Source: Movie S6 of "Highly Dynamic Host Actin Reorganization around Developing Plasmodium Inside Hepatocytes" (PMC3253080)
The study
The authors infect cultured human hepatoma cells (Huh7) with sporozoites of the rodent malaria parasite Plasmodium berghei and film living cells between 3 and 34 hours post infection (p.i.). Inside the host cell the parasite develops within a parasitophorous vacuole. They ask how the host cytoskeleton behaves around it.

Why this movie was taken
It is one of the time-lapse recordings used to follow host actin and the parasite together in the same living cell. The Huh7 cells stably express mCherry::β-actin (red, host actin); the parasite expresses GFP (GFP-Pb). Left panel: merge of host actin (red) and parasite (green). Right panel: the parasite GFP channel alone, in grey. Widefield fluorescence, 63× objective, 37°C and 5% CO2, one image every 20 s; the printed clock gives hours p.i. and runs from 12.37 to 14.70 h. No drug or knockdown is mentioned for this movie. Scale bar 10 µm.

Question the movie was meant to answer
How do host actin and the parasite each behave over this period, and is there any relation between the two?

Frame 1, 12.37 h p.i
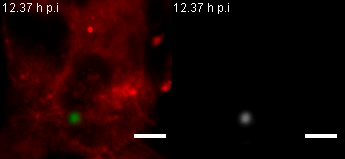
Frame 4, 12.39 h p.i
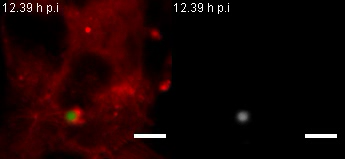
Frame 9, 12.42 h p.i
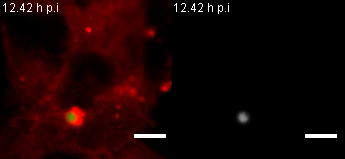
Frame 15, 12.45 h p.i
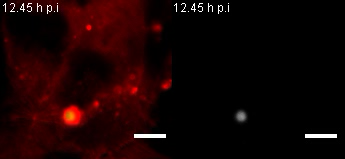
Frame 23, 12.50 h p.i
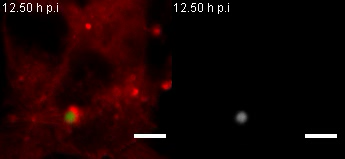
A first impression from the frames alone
Host actin switches from a minutes-long flash to an assembly that lasts until GFP loss. Seen: no actin coat at 12.37 h, a saturated cap and shell by 12.45 h, mostly dismantled by 12.50 h, then rebuilt and never fully removed until after GFP loss. From the companion movie as summarised in the notes, an earlier shell on apparently the same parasite also cleared in minutes. Inference: the response may be excitable at first and become locked on, for example when the vacuole membrane changes identity, is damaged or is tagged for autophagy. Persistence, rather than the presence of actin, may mark parasites that are lost.

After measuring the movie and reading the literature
Host actin flash regrows and stays until parasite loss
Around one malaria parasite in a liver cell (1 of 1 lost parasite filmed), host actin flashed on, fell back to about a third without clearing, then regrew and stayed for over 1.5 hours until the parasite's signal vanished; whether this is a real "switch", or marks doomed parasites, is untested.

Two tests the reader's claim needs could not be run: episode duration against fate in many parasites, and a marker of the vacuole membrane or autophagy. What follows rests on one parasite.

What is seen. The vacuole starts bare. Actin appears at frame 3, encloses the parasite by frame 13 and retreats to a one-sided cap by frame 27, with 34% of peak excess and a third of the circumference. It regrows, is high near frame 90, and is still present when GFP collapses within about 40 s at frames 335-337. Actin never leaves between the phases, so this is a flash with an incomplete retreat. Whether the late phase is stronger depends on the measure: within 3 um, and in raw excess, the first flash is higher. It is certainly longer.

Movie S2 shows the same parasite about an hour earlier. A full shell formed and cleared in about 3.5 min. Half an hour between the clips is unseen.

A hidden acquisition break lies at frames 40/41: GFP jumps 42% and relaxes, focus changes, the clock runs on. S5 has two such breaks. The dip and the onset of regrowth precede the break, so they are real; the late duration is a minimum.

What is not shown. The late actin is not locked: its ratio falls by 56-61% between frame 90 and GFP loss. Nor does persistence by itself mark doomed parasites in the movies opened: S4 carries an asymmetric cloud through its 33 min and S5 an intermittent one over nominally 40 min, both with the parasite still visible. Both are weaker-looking clouds, display scaling differs, and later fate is unknown, so they limit the claim without refuting it. Over the whole study, 73 of 77 parasites with actin did not disappear.

The paper already reports short and whole-movie episodes, the link with loss (4/77 against 4/485) and that actin as strong as in S6 was never seen around survivors. It calls S6 progressively stronger, and Fig 6 skips the trough. The dip and the later decline are left out. The actin ring is still open just after GFP vanishes and closes later, which fits leakage or death followed by closure at least as well as squeezing out; cause is untested.

The nearest precedent is Cryptococcus phagosomes, where short and long flashes coexist, occur only on permeabilised phagosomes, and take up twice the time on those later expelled. What remains new is the order of events on one Plasmodium vacuole.

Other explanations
1. True excitable-to-locked switch (vacuole identity, damage or autophagy). About 12%. For: three bouts in 1 parasite, only the last long. Against: late decline; S4 and S5 carry long clouds with the parasite still visible; no marker.
2. Actin force deforms and eliminates the parasite (the paper's leading hypothesis). About 13%. For: deformation beside asymmetric actin at frames 27-32 and at 12.89 h. Against: the first deformation is near the actin minimum; GFP goes while actin declines; the ring is open at loss.
3. Phototoxic injury drives actin and death. About 10%. For: hours of two-colour imaging with bleaching. Against: 554 of 562 imaged parasites did not disappear. No unilluminated control seen.
4. Focus or splice artefact makes the dip. About 5%. Against: dip is about 14 frames before the break; GFP edge sharpness is steady in frames 6-31. For: sharpness does fall at frames 36-40, so the slow regrowth just before the break may be blurred.
Photobleaching does not explain GFP loss: a 40 s drop after 0.2-0.3% per frame decline.

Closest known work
Nearest: PMC2920849 (Cryptococcus phagosomes; passages opened). Repeated actin flashes of 1-2 min and of tens of minutes; phagosomes later expelled spend twice the share of their lifetime coated (0.32 against 0.16, p=0.028); flashes only on permeabilised phagosomes. Same: mixed durations and time-in-actin linked to fate. Differs: fungus in macrophages, live expulsion, no one-way switch.
PMC3253080 (source, opened): actin clouds of all durations, statistically linked with loss; strength, not duration or history, is tied to loss.
PMC3469565 (Chlamydia; abstract only): actin coats that do not flash, correlated with extrusion.
PMC5995216 (liver-stage review; passages read): cites the source for an actin cage; nothing returned on duration.
Yam and Theriot 2004, Liebl and Griffiths 2009: only through citations.
Left as new: the order flash, incomplete retreat, lasting regrowth, loss on 1 Plasmodium vacuole.

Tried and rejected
Dip as a splice: rejected (dip at 27, break at 40/41). Dip as focus loss: unlikely, edge sharpness steady at 0.20-0.22 in frames 6-31, falling to 0.17-0.18 only at 36-40. Dating the break by correlation: too rough, confounded by refocus. Late phase as the strongest: dropped, since two of three measures put the first flash higher. Comparing absolute actin between movies: not valid, display scaling differs (background 71 in S2, 43 in S6). S5 as a strong counterexample: softened, its cloud is weak (ratio above 0.3 only in frames 125-149), intermittent between frames 56 and 182, and crosses a break at 116/117. Nine literature searches found no link of actin duration to Plasmodium fate.

